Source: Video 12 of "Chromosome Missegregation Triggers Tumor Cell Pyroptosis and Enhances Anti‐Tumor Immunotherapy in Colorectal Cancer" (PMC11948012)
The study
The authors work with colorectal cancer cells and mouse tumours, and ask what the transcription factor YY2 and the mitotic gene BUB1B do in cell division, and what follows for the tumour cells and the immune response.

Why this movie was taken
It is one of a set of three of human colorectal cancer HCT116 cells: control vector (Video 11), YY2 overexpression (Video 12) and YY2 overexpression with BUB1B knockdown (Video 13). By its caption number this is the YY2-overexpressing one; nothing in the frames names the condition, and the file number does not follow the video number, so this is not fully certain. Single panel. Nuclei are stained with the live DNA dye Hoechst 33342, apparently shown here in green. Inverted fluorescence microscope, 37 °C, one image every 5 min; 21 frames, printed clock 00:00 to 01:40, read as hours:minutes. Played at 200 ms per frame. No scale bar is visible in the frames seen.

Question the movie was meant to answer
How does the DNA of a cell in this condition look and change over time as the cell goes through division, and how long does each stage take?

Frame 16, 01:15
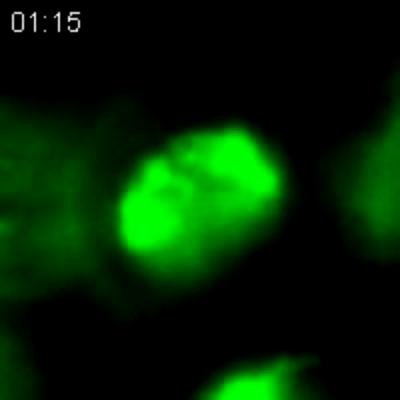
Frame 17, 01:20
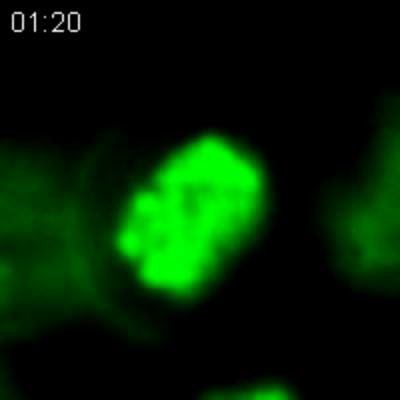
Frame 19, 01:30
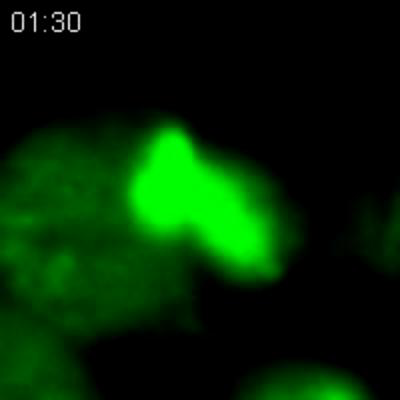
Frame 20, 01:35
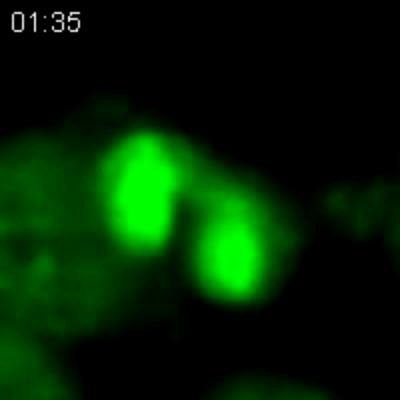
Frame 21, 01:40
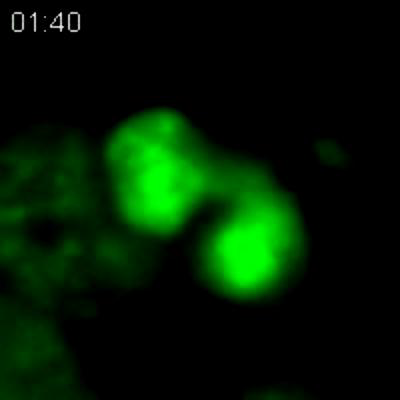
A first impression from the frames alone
Sister separation nearly stops at a short distance while one mass already looks looser. The two masses part between 01:30 and 01:35, but their centres move at most about a tenth farther by 01:40. Their separation is clearly less than the length of the earlier edge-on plate. Human anaphase usually pulls sister sets about a plate length or more apart within several minutes. A stall at this distance, with one mass broader, lumpier and dimmer, could mean chromosomes still tethered, a weak anaphase B, or mitotic exit (slippage) before segregation is complete. The possible outcome, rejoining into one tetraploid nucleus, is not seen because the movie ends. Foreshortening of a tilted spindle could produce the same view.

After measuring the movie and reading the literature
Sister chromosome sets slow down as division ends
In one cell labelled as overexpressing YY2, the two separated chromosome masses move only about a tenth or less farther apart in the last five minutes, but the one control cell filmed long enough to compare slows at least as much, so this looks like the ordinary end of separation, although hidden depth and the cell's later fate were not seen.

Near the end of this movie two chromosome masses have parted, and the first reader asked whether separation had stalled. What cannot be tested comes first: there is one focal view, no spindle or furrow marker, and no frame after 01:40. A 3D distance and the final nuclear number are out of reach.

The slowing itself is real in projection. Centres are 108 and then 112 px apart at one threshold, and a uniform split gives a step of +5 to +13% across thresholds, after a much larger step from the V-shaped pair at 01:30. The final distance is 0.66-0.68 of the edge-on plate.

It is not special to this cell. Of five other movies, three have enough frames to ask. All three move little after the first interval, including the only testable control, shCon, at 67, 77 and 78 px. The control-vector cell ends at 0.67 plate lengths and shCon at 0.53, so the YY2 cell is not shorter than either of two controls. Measurements against this reading exist. Counting 01:35 as the first split makes its next step the smallest of six with mixed picking, though not with the uniform method. YY2 Video 2 keeps creeping rather than stopping.

Time scale fits. Anaphase probably began between 01:20 and 01:30. In RPE-1 cells spindles gain 7.1 um in the first 5 min, and in HeLa most anaphase B is over by 15 min.

A tether should leave DNA signal in the gap. The direct line drops to 10 grey levels by 01:40. A faint band on one side fades from 122 to 97; it is no brighter than haze between control sisters, but it is more one-sided than in those controls. A thin bridge therefore stays possible at about 10%.

The looser look of one mass is at least partly a viewing effect: frame 21 is sharper, the neighbour dims and both masses shrink. Foreshortening is plausible, but sister shape does not settle it.

The source paper shows this cell at 1:30 and 1:40 in Fig. S9G, measures time to anaphase onset only, and counts bridges in fixed cells. The nearest published comparison is the HeLa time course. What is seen is late slowing in one cell; its being ordinary is inferred from two control cells and published timing. No claim is made about YY2 cells as a group.

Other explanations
1. Bridge or tether (about 10%). For: the off-axis band, 122 and 97 grey levels against only 28 and 1 at the mirror position, a one-sidedness not seen in either control (differences of 5 and 34 or less); the paper counts more missegregation in YY2 cells. Against: the band fades, is no brighter than the inter-mass signal of pcCon (126) and about that of shCon (125, 106), and the centre line falls to 10. Haze or cytoplasm would look the same. Untested: no bridge marker.

2. Weak anaphase B (about 4%). For: +4 to +13% step. Against: the testable control moves less. Untested: spindle length.

3. Slippage or re-fusion (about 1%). For: the clip ends before the outcome. Against: two sets of similar size (ratio about 1.24) follow an aligned plate; slippage exits without sister separation (established knowledge). Untested: cyclin B and fate.

4. Focus/display change: not exclusive; it explains at least part of the "looser" look. Early normal decondensation may add to it.

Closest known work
Nearest: PMC1853238 (opened, passages): in HeLa most anaphase B is complete by 15 min after onset. Same: movement ends on this time scale. Differs: HeLa/PtK2 and Plk1 inhibitor.

PMC8098747 (opened, passages): RPE-1, fast elongation in the first minutes. Differs: 3D, spindle markers, motor depletion.

PMC11234461 (opened, passages): YY2-overexpressing HCT116, same Hoechst/5-min method, 53.6 to 73.7 min. Differs: no sister distance in the passages read.

PMC11948012 (source, opened): same cell in Fig. S9G.

Left as new: nothing beyond an unplotted distance in one cell.

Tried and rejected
My first comparison mixed peaks and centroids. It suggested V13 sisters come back together (0.75 to 0.51 plate lengths); the uniform method shows 103-107 px, flat, so I withdraw that. Watershed distances carry a 75-px limit around hand-placed seeds.

Bridge test by parallel lines: brightness not above controls, but one-sidedness is. A similarly one-sided band occurs in pcBUB1B V8 (208 against 101). Tilt from sister aspect: inconclusive. Total intensity as DNA amount: unusable because of clipping and focus. The 20 um bar in Fig. S9G would make the plate about 26 um, too long, so ratios only (inference). The V13 plate length is uncertain because neighbours merge; V2 has none.

